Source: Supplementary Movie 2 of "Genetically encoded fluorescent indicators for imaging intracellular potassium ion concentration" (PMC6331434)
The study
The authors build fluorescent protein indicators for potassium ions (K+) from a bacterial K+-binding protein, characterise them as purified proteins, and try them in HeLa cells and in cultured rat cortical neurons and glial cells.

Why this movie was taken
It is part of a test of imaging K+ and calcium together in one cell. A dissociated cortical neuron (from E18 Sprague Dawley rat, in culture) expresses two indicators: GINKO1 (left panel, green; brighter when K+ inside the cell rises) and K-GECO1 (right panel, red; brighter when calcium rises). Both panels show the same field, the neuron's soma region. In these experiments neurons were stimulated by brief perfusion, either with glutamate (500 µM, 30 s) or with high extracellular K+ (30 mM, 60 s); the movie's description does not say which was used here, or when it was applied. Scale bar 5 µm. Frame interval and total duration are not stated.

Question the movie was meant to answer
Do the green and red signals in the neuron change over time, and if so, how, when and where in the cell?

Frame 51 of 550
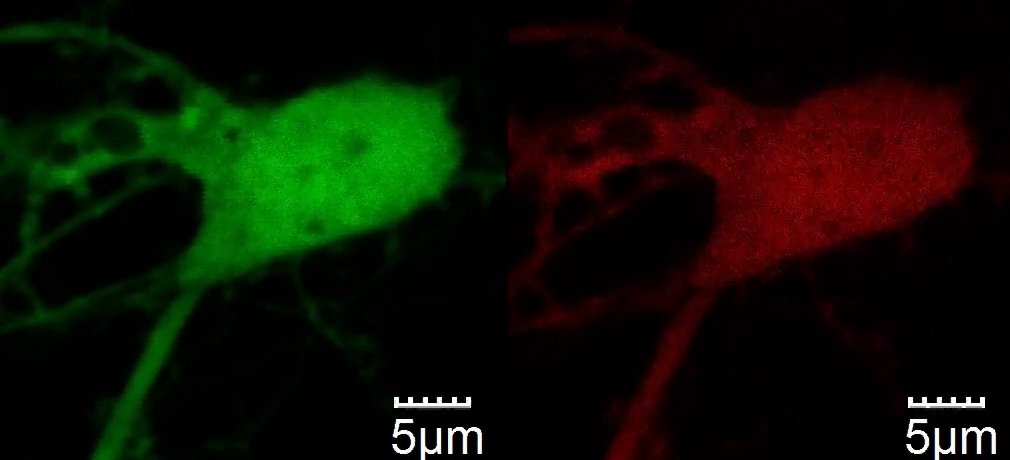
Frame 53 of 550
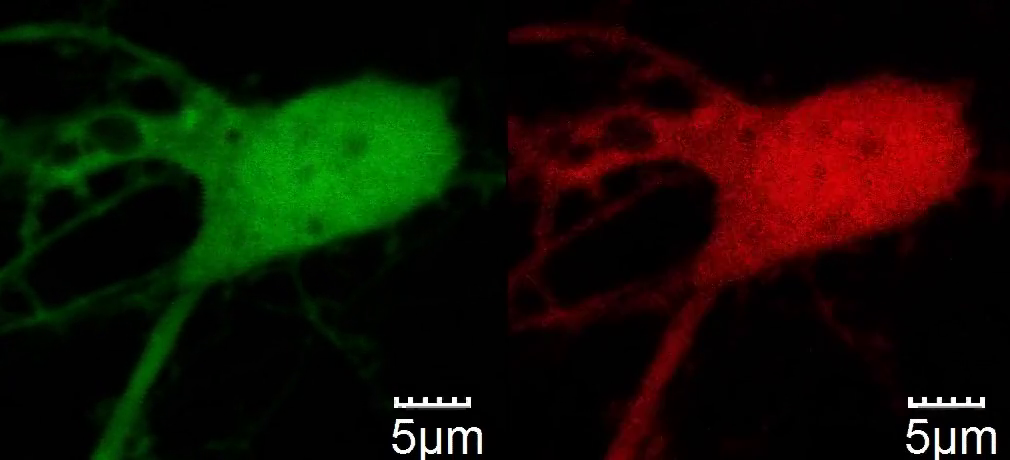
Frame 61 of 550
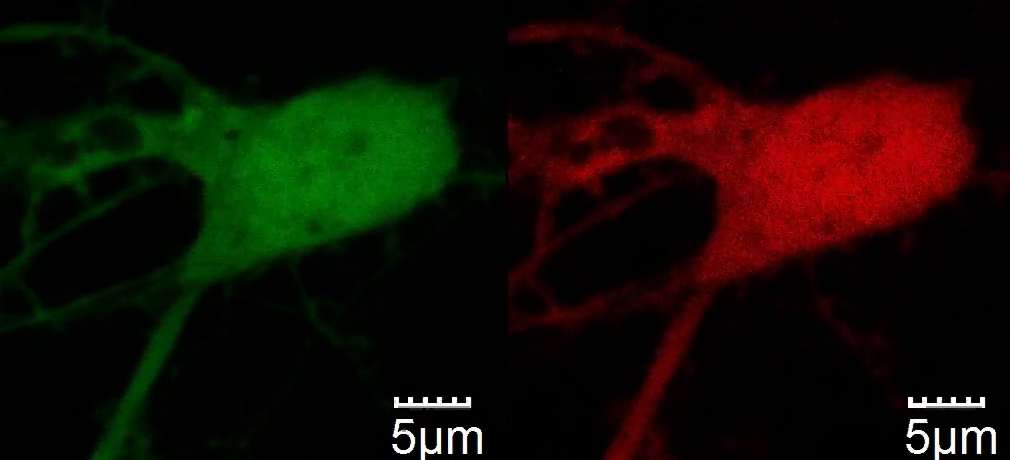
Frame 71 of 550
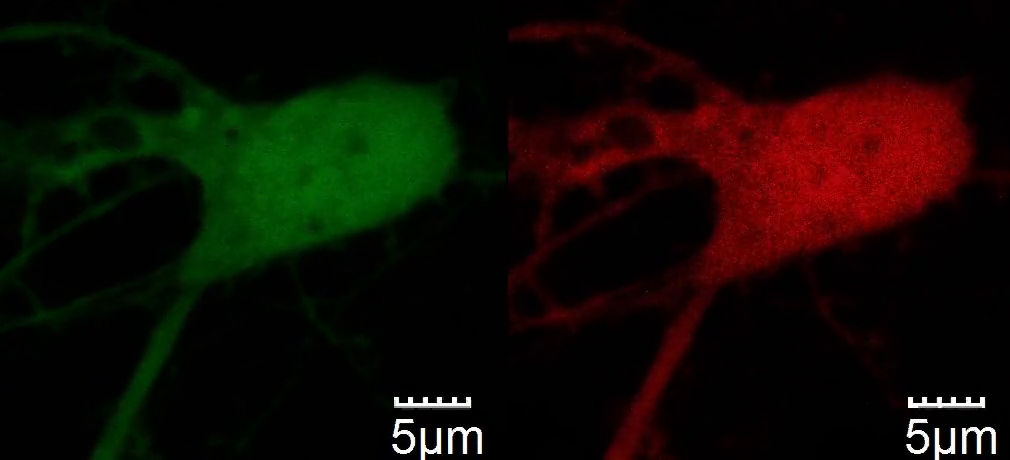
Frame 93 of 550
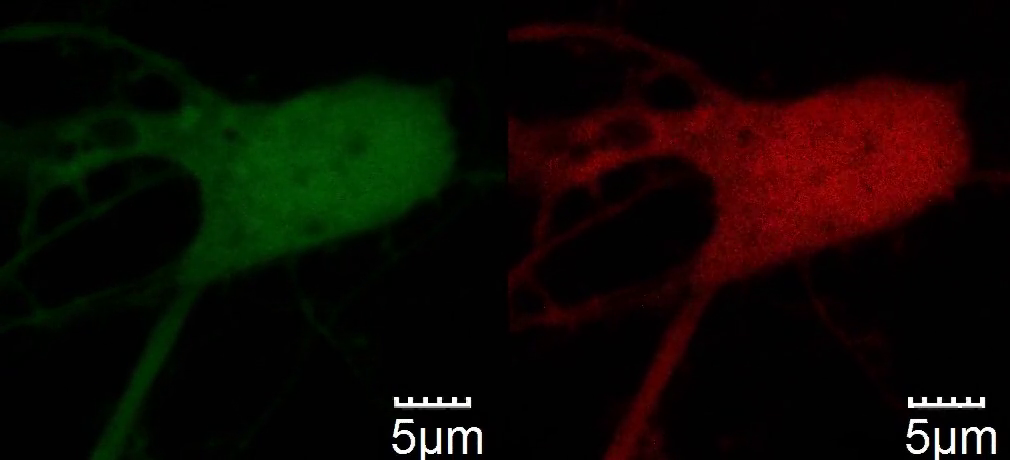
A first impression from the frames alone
GINKO1 loses more than half its signal, which a partial K+ loss should hardly produce. Seen: K-GECO1 steps up at frame 51, then GINKO1 ramps down over about 45 frames to a little under half its pre-response level while the soma keeps its outline. Known (cited in the notes): purified GINKO1 half-saturates near 0.4 mM K+ and has a pKa of 7.4. A neuron starting above 100 mM K+ would need to lose nearly all of it to dim GINKO1 this much by binding alone. Inference: the signal mainly reports acidification that builds up after calcium entry, or GINKO1 has a much weaker K+ affinity in cytoplasm than in the cuvette. Either would change how the movie is read as K+ imaging.

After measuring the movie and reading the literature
Potassium sensor dims more than potassium loss allows
In the one neuron measured, a green potassium sensor lost 55% of its light after stimulation, which by potassium binding alone would require the cell to lose almost all its potassium, so part of the dimming is probably the cell turning acidic, though acidity was not measured.

No pH was measured here and no K+-insensitive control exists in the movie or paper, so the cause of the dimming is untested. What is seen is its size.

In the one neuron in this movie, calcium jumps 2.5-fold in one frame; GINKO1 then decays with a time constant of about 13 frames to 0.454 of baseline at frame 98, and the soma centre returns to 1.01 by the end. All five regions measured lose nearly the same fraction. Outline and sharpness are kept, no cell pixel is saturated, and recovery argues against bleaching. The shape matches the paper's glutamate trace, not its high-K+ trace. The paper reports the drop (mean 43%, n = 10) and reads it as K+ efflux.

Can binding explain it? I scanned affinities from 0.42 to 100 mM and several values of the sensor's K+-free brightness. To fall to 0.454 from 100 mM, K+ must drop to about 4 mM or less, whatever the affinity; at the published affinity, to about 0.02-0.04 mM. The first reader is right that a partial loss should not do this. The authors' HeLa calibration (7 cells) supports a weaker apparent affinity, his alternative, but spans only a 26-31% loss.

Near-total K+ loss is harder to dismiss than I first judged. GINKO1's rate constants imply a Kd of 9.2 mM. KIRIN1's 15% fall, read on its cuvette curve, corresponds to about 4 mM K+, at which a 9.2 mM GINKO1 would dim by 38%; at its published 0.42 mM it would dim by only 5%. The HeLa ceiling may also be too low if valinomycin did not equilibrate the cytosol.

Against K+ alone, Na+ entry should brighten the sensor (model), and KIRIN1 recovers far sooner than GINKO1. GINKO1's pKa is 7.4: pH alone would need about half a unit, or 0.3-0.4 beside a HeLa-sized K+ part; up to 0.3 is reported for strong activity. I infer a mixture, with acid likely a material part and about even odds of being most of it.

The hazard is known. The GINKO2 paper shows parallel pH changes in fly neurons and glia and declines to read the signals as K+; a later neuronal study repeats the warning. What remains new is the numerical comparison for this data set. Matching GINKO1 with a K+-insensitive mutant and a pH sensor under the same glutamate pulse would decide it.

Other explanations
A. Near-total K+ loss with a Kd of several mM in the cell and little pH effect (about 20%). For: kinetic Kd 9.2 mM, KIRIN1 -15%, RGEPO2 about -48% with the same glutamate dose; opposite movement of KIRIN1 donor and acceptor (Fig. 5e). Against: this cell still needs about 0.04-2 mM at that Kd, Na+ entry would oppose it, and the signal returns to 1.01. This is the strongest rival and is not excluded.
B. Partial K+ loss with weak in-cell affinity (under 5%). The graded HeLa response supports weaker apparent affinity, the first reader's alternative, but no Kd in the scan gives 0.454 above about 4 mM.
C. Acidification alone (about 5%). Needs about half a pH unit; KIRIN1 suggests some real K+ loss, although quenching of its Venus acceptor could imitate part of that.
D. Swelling and dilution (under 5%). Needs 2.2-fold volume; outline unchanged, loss equal in soma and neurites, K-GECO1 still 2.9 times baseline at the nadir. Height was not measured.
E. Focus, bleaching, drift (under 3%). Sharpness and outline hold; signal returns.
F. Display gamma inflating the fall (possible in part, about 10%). The plotted mean of 10 is -43%, also above the HeLa span, but the upper SD edge, about -0.32, is close to it, so some of the ten neurons may lie within it.
G. Quenching by calcium-bound K-GECO1 (under 5%). Red jumps in 2-4 frames and decays while green keeps falling.

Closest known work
Nearest: PMC9481166 (GINKO2; passages opened). Same: GINKO1 pKa 7.4; GINKO2 inherits the pH sensitivity; pHuji-GINKO2 in Drosophila shows neurons dimming and glia brightening with parallel pH changes, so signals 'cannot be conclusively interpreted as K+ changes'. Differs: GINKO2, fly brain, KCl or electrical stimulation; the passages read do not revisit the 2019 glutamate data. Left as new: only the numerical comparison of this GINKO1 response with its own binding and HeLa calibration.
PMC11178854 (lc-LysM GEPII; passages opened). Same: bicuculline acidifies neurons (minimum 2.2 min; K+ sensor minimum 3.5 min); repeats the GINKO2 warning. Differs: FRET sensor, concludes real K+ loss.
PMC12456824 (RGEPO; passages opened). Same glutamate dose, RGEPO2 falls about 48%, read as efflux. Differs: other sensor.
PMC4282566 (abstract only): activity-evoked Ca2+ rise with about 0.1 unit acidification in fly nerve terminals.

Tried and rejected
Focus loss, drift, swelling, bleaching, saturation, repeated frames and black-level offset were measured and do not explain the fall (a check crashed partway and was rerun as 18). No travelling wave beyond 1-3 frames. The turn of GINKO1 (frames 97-111) falls beside a faster K-GECO1 decline (105-111); washout or shared clearance cannot be told apart without an event marker. The earlier version treated the HeLa span as a firm ceiling and rated acid as the larger share at 75%; the scan, the kinetic Kd and the KIRIN1 conversion do not support that confidence, so it was lowered. Searches for a direct glutamate-pH measurement in cultured neurons gave no openable close match.

